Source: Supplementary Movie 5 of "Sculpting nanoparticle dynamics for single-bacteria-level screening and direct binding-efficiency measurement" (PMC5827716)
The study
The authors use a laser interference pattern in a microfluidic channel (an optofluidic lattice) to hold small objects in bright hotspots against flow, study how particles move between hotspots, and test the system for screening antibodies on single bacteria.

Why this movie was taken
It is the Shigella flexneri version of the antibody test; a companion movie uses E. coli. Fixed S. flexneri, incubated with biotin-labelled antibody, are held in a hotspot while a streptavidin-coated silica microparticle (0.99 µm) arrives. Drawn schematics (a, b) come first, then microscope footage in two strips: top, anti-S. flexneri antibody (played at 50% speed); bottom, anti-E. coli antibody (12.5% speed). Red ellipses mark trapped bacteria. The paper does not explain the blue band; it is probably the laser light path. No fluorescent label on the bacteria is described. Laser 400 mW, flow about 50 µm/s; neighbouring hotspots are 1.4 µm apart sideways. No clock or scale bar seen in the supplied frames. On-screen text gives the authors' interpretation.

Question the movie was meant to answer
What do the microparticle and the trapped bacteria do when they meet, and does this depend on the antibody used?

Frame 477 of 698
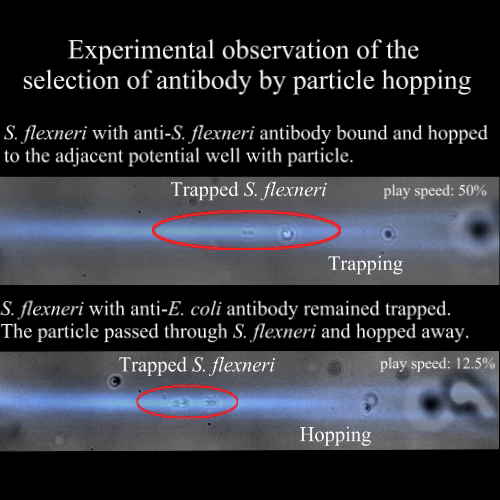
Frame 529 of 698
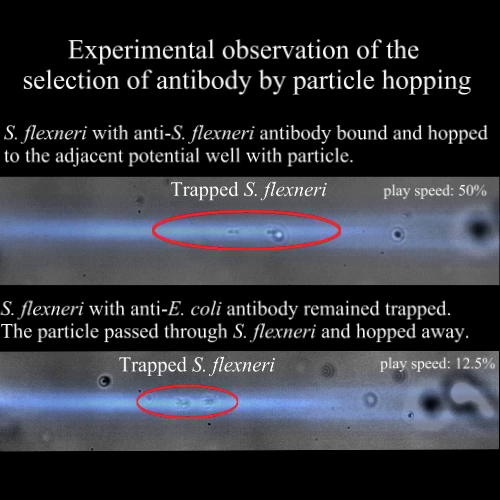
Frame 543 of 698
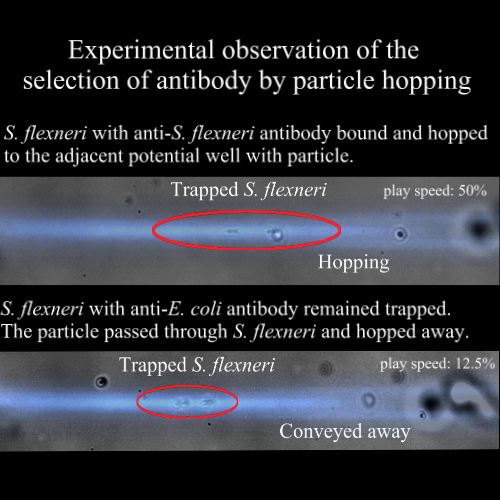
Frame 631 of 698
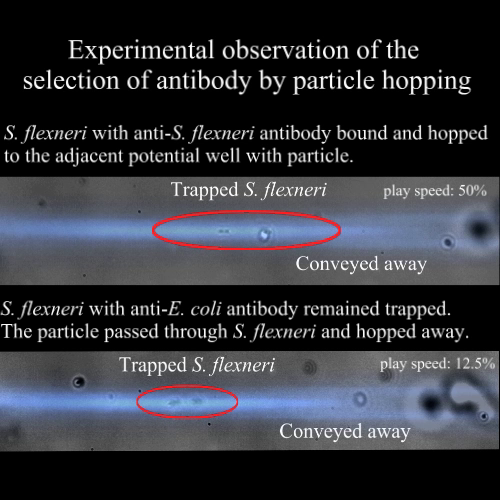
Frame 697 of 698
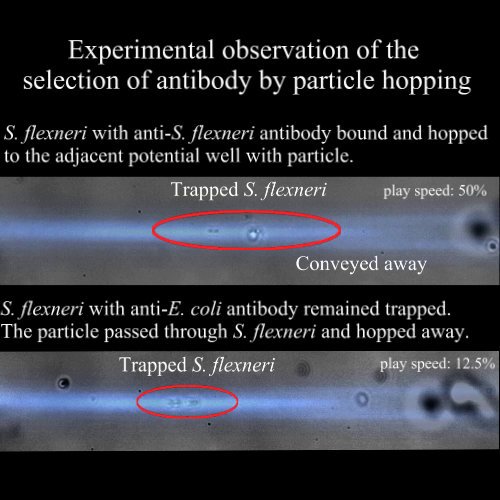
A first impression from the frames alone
The two particles cover the same stretch of side lane at nearly the same displayed speed, although the labels imply a fourfold difference in real speed. Read by eye, each particle takes about 95-100 frames to cross a similar stretch after hopping (anti-E. coli about 543-637, anti-S. flexneri about 597-697). At 12.5% and 50% playback, the anti-S. flexneri particle would really be about four times slower. On approach to the cells, the same correction makes the two speeds far more alike. The slowing after the encounter could therefore be a better sign of attached cargo than the hop itself. Established knowledge: one rod should not raise drag fourfold. Inference: net speed is light push minus flow, so a modest rise in drag or loss of push could be amplified. Different flow, laser or lane depth between runs, or a playback label that does not hold throughout, would also explain it. The notes do not compare lane speeds.

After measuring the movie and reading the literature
Slow bead after hop: cargo not shown
In one pair of clips, a bead said to carry a bacterium moves about three times slower after its sideways hop than a bare bead, relative to its own earlier speed, but in the one other pair available the difference is only about 1.35-fold, so the footage cannot say whether the bacterium is the cause.

The tests that would decide this, many bare and bound beads at the same flow and power with raw timestamps, cannot be run: there is one bead per condition, in two movies.

After meeting trapped bacteria, a streptavidin bead slips sideways into a neighbouring light lane and is pushed away against the flow. The first reader saw that the bead said to carry a Shigella cell and the one said to be bare cross this lane equally fast on screen, although their strips are labelled 50% and 12.5% speed.

The screen measurement holds: 98 and 103 frames for the same 73 px, or 3.8-fold by the labels. Magnification differs by about 15% at most, judged by hop size. The approach is less alike than claimed by labels, 1.35-fold rising to 2.6-fold.

To avoid the labels I divided lane speed by the same strip's peak approach speed and by the drift of free objects. Movie 5 keeps a threefold or larger contrast (0.052 against 0.161; 0.80 against 2.9). In the E. coli companion the labels imply 3.4-fold, but the approach before contact is already 2.5-fold slower by those labels; label-free, 1.35-fold remains. The sign repeats in 1 of 1 movie, the size in 0 of 1, and the bound E. coli run (2.8) matches the bare Shigella run (2.9).

The cause is untested. Local differences in flow and light are my preferred reading. One bare bead in Movie 2 stalls and wanders after hopping, drift in the bottom strip of Movie 5 varies, and the top strip has an extra bead-like object in the beam. Against this, peak approach scaled by drift is alike within each pair (15.3 and 17.8; 21.2 and 20.9), so a simple overall difference in laser or flow is not seen, and cargo stays possible. Yet the slowness is present before the hop too (0.015 against 0.079), and an attached cell is not resolved in the lane.

The clock is uncertain. Supplementary Fig. 11 prints 3.31 and 1.14 s for the two passages, so the slow run is visible in the paper, but eye-matching gives a rate ratio near 2.5, and the two non-specific runs carry nearly the same printed times. The paper reports that residence time, about 0.11 s over 300 events, did not depend on binding; this bead lingers over a second, so it may be untypical.

Separating bead complexes from free beads by light against flow is known (PMC13304465). What remains is a weak lead, not a demonstrated sign of cargo.

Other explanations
1. An attached cell slows the bead (more drag or less push). About 25%. For: same sign in 2 of 2 movies; approach alike after drift scaling, lane unlike; Supp. Fig. 11a shows the leftmost cell gone after contact. Against: E. coli only about 1.35-fold; bound and bare runs overlap; slowness already present before the hop; one event per condition; a review of optical chromatography describes bead dimers held FURTHER along the beam. Untested: whether this bead carries a cell, which is not resolved in the lane.

2. Playback labels alone. About 10%. For: label and printed-time clocks disagree in main bottom and E. coli top (eye-matched). The printed times of the two non-specific runs, 0/0.68/0.85/1.14 and 0/0.68/0.85/1.17 s, are almost identical, so printed times may not be independent. Against: the label-free contrast in Movie 5.

3. Magnification. Under 5%: hop sizes agree to about 15%.

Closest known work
PMC13304465 (opened at passages): review of optical chromatography. Same: light push against counterflow, used to tell bead complexes from free beads; it describes an Imasaka-group immunoassay in which bead dimers had up to 500 µm greater retention distance. Differs: bead dimers, not bead plus rod; equilibrium position, not lane speed; dimers pushed further. The original papers were not opened.

PMC5827716 (source, opened): co-hopping as readout and unchanged residence time; lane speed not reported in what was read.

PMC13030457 (search abstract only): friction of a trapped streptavidin bead followed as biotin-BSA binds.

Left as new: only lane-speed loss as a possible sign of bacterial cargo, not found in searches 33, 34, 35 and 39, and unproven here.

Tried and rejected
Labels as a sufficient explanation: label-free ratios do not allow it in Movie 5. Magnification: hop size, not enough. Overall laser-to-flow difference: drift-scaled approach is alike, so not supported in its simple form. Printed times against frames: by eye only, used as a warning. Brownian motion as a clock: considered, not run (tracer sizes and depths unknown). Not possible here: bare and bound beads over many runs at the same flow and power; a fluorescent cell; raw timestamps. Frame differences showed a regular encoding pulse and caption changes, no splice seen within the footage; repeated source frames cannot be tested with every second frame decoded. Wide kymographs were partly hidden by captions, so tracks used narrow windows around hand-placed seeds.

